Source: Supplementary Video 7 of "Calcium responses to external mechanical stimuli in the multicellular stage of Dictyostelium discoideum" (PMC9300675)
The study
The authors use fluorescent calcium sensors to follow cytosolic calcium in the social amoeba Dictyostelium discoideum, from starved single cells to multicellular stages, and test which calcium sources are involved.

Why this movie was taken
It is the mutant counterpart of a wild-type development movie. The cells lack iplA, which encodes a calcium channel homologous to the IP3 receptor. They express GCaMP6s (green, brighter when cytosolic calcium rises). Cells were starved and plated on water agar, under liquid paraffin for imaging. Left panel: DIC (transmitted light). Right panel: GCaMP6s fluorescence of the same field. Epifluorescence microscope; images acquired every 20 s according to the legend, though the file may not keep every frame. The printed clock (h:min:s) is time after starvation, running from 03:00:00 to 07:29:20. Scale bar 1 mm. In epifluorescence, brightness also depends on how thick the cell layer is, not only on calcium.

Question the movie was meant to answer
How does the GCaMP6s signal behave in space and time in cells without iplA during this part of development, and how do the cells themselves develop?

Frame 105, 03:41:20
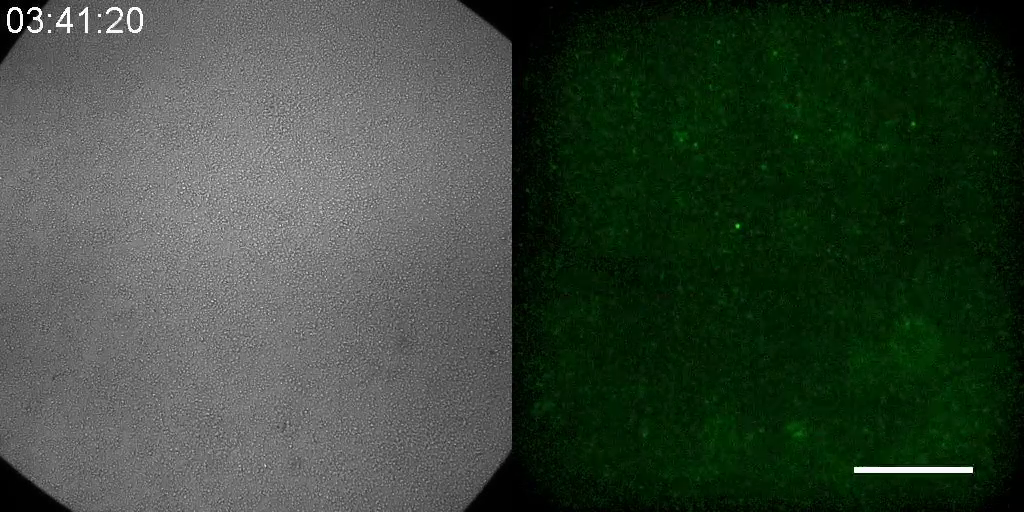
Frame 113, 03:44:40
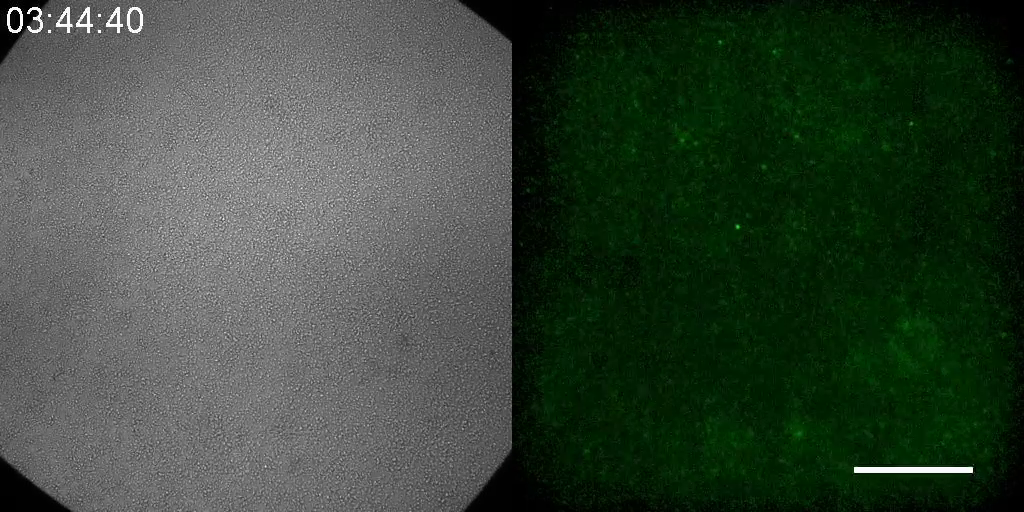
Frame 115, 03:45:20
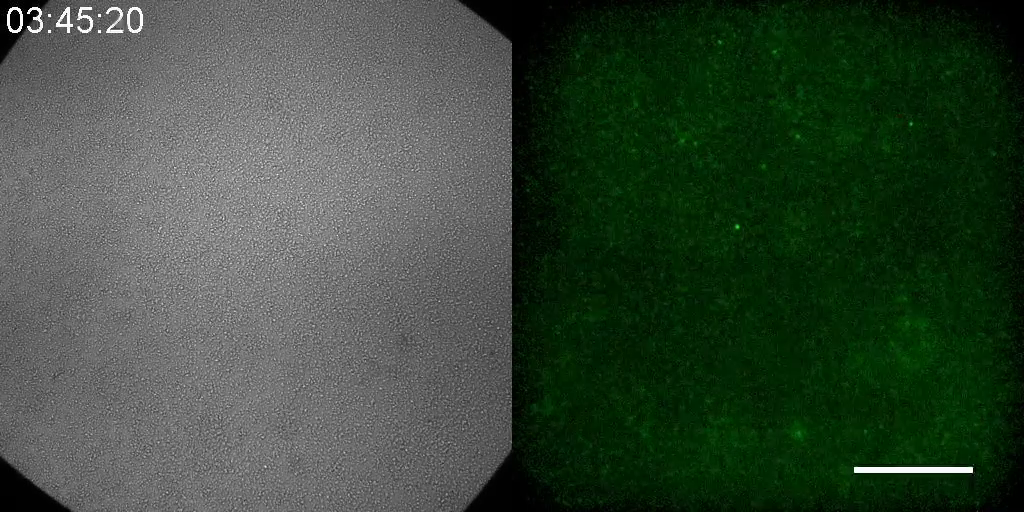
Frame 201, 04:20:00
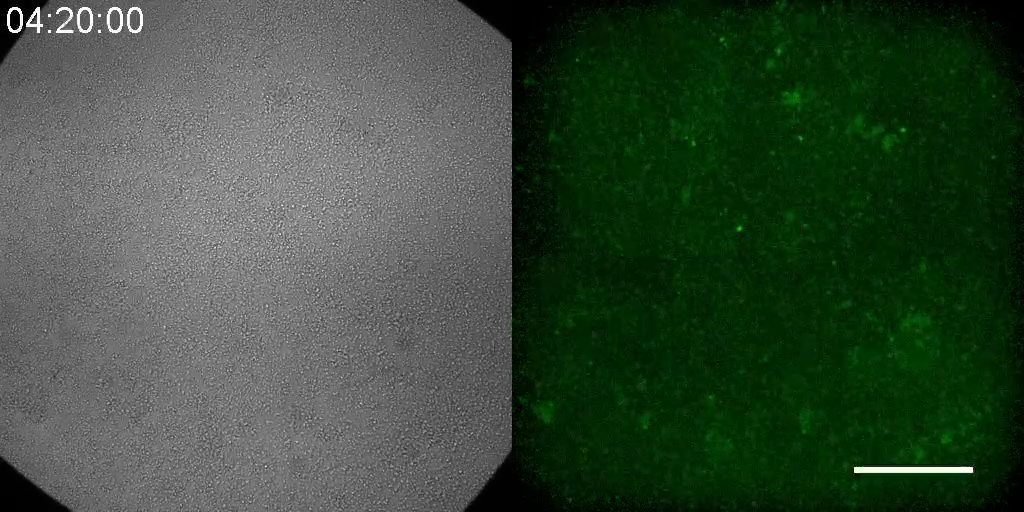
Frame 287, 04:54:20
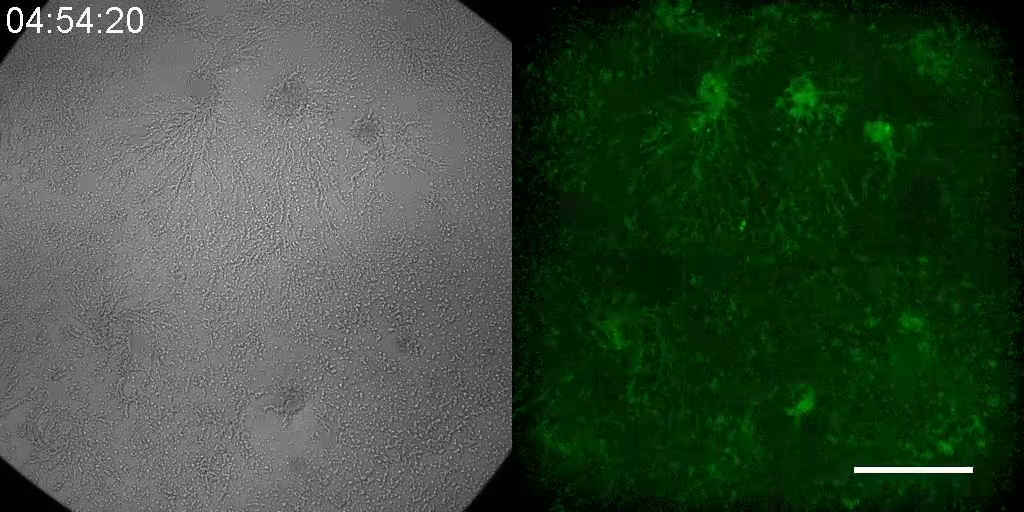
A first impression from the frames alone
Periodic outward movement waves run without matching calcium waves. Bands of faster cell movement spread outward in DIC every four to five minutes at about 0.3 to 0.4 mm per minute. GCaMP6s varies in step by only about 0.2 percent or less, against 2 to 3 percent in the companion wild-type movie. Such bands are known to follow cAMP waves, so the inference is that relay and the motility response keep near-normal period and speed without an IplA-dependent calcium rise. This separates the calcium wave from the relay oscillator within one field. It does not show that cAMP itself is normal.

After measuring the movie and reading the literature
Inward-movement waves persist as calcium waves nearly vanish
In the one available movie of amoebae lacking the calcium channel IplA, all 12 waves measured carried cells toward the aggregation centres at near-normal rhythm and speed, while the calcium-sensor wave that goes with them in normal cells was about twenty times weaker.

What cannot be tested comes first: cAMP was not imaged, there is no rescue, no positive sensor control exists in starved mutant lawns, and there is one movie per genotype.

During Dictyostelium aggregation, cAMP pulses spread outward and cells step inward as each pulse passes. In wild type a calcium wave travels with it. Does the step survive when the calcium channel IplA is missing?

In this movie it does. Uneven 40/60 s frame spacing alone creates a 4-min rhythm, so I normalised each time point by the field. Curved bands of movement still expand from the upper centres. From about 4:14, not 4:00, their period shortens from 4.55 to 4.0 min and speed falls from 0.5 to about 0.3 mm/min. In 12 of 12 mutant waves cells flow toward the source faster inside the band than between bands, as in 13 of 13 wild-type waves. Flow is radial, not tangential, and brightness barely changes, which rules out focus bands.

GCaMP6s hardly follows. Locked fluorescence is 0.03-0.23% in the 12 mutant waves and 1.8-4.1% in the 13 wild-type waves: about 20-fold overall, 15-fold in grey levels, 8-fold for the closest pair. Waves of 0.5% or more added to the mutant record are recovered. Against a total absence, the residual exceeds its null and keeps one phase in 12 of 12 waves, opposite to movement and unlike wild-type calcium. Cell shape or motion blur is the likelier cause, but a small calcium component is possible.

The best explanation is that relay and the inward step do not need the IplA-dependent bulk calcium rise for their rhythm, speed or direction. The cAMP link is inferred. Pressed iplA-null slugs do light up, but starved mutant cells respond neither to cAMP nor to pressing. Earlier work says residual calcium changes are needed for chemotaxis in this mutant.

The paper already reports the missing oscillations, plotting one mound box, and its Discussion suggests that cAMP and IplA calcium signalling act independently. It does not, in what I read, mention the movement waves in its DIC panel. Aggregation without the transient is known (PMC555532). What is left is the wave-by-wave measurement in one field. Two older papers on this mutant could not be opened, and one may already include or dispute it. I rate this a sound new case of a known conclusion; a cAMP reporter with a red calcium sensor in null and rescue would settle it.

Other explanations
1. Frame-spacing or codec artefact. For: 4-min global rhythm exists. Against: removed; fronts travel; flow is radial only. 2%.
2. Focus or illumination bands. Against: about 0.06% brightness change, directed flow in 12 of 12 waves. 2%.
3. Sensor or display blind in the mutant lawn. For: different display scale (lawn 46 v 31, late background about 21 v 13 grey); no positive control in starved mutant cells; codec loss of weak signal cannot be tested after decoding. Against: no clipping at zero, the wild-type 0.8-grey-level wave survives the same kind of file, slugs of the strain respond. 7%.
4. The residual 0.11% is a small calcium wave. For: significant and phase-consistent. Against: phase is opposite the movement peak, unlike wild-type calcium, as expected if moving, flattened or blurred cells look dimmer. 30% that some of it is calcium.
5. Non-cAMP driver of the bands. No evidence; 4%.

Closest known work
Nearest opened besides the source: PMC555532 (opened by keyword): iplA-null cells aggregate without a detected cAMP-induced calcium rise, 1-2 h late with broken streams; residual calcium changes needed for chemotaxis. Same: aggregation without the transient. Differs: no wave period or speed, no simultaneous movement and calcium imaging in the passages read. Left as new: per-wave measurement in one field that the movement wave persists while the calcium wave is about 20-fold smaller.
PMC9300675 (source, opened): see above; states the independence idea.
PMC11274586 (opened by keyword), review: IplA mediates detectable calcium oscillations; no null movement waves in passages read.
PMC13696953 (opened by keyword): IplA needed for chemoattractant-induced calcium in single cells; no waves measured.
PMC10865387 (opened, no passage on IplA or calcium).
PMC6478855 (abstract only): optical-density waves reflect periodic movement; cAMP waves measured directly.
Not opened: Traynor 2000 and Lusche 2012 (guessed ids not in the open collection). Lusche's title claims a fundamental role for IplA in natural aggregation and may contain or contradict this observation.

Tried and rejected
My own earlier statement that the mutant residual has an inconsistent lag: wrong, caused by taking absolute correlation; the signed phase is consistent. My earlier 'at least fifteen-fold': replaced by about 20-fold overall, 15 in grey levels, 8 for the closest pair of waves. Raw movement rhythm without field normalisation. A single ring centre: the fitted centre shifts, so several sources contribute. GCaMP spectrum in the mutant shows no 4-5 min peak; its power sits at the slow limit, 9.75 min. Single-frame wild-type DIC maps look like noise, though band-passed ones are coherent. Comparing onset time or step size finely between genotypes: one movie each, different image quality.

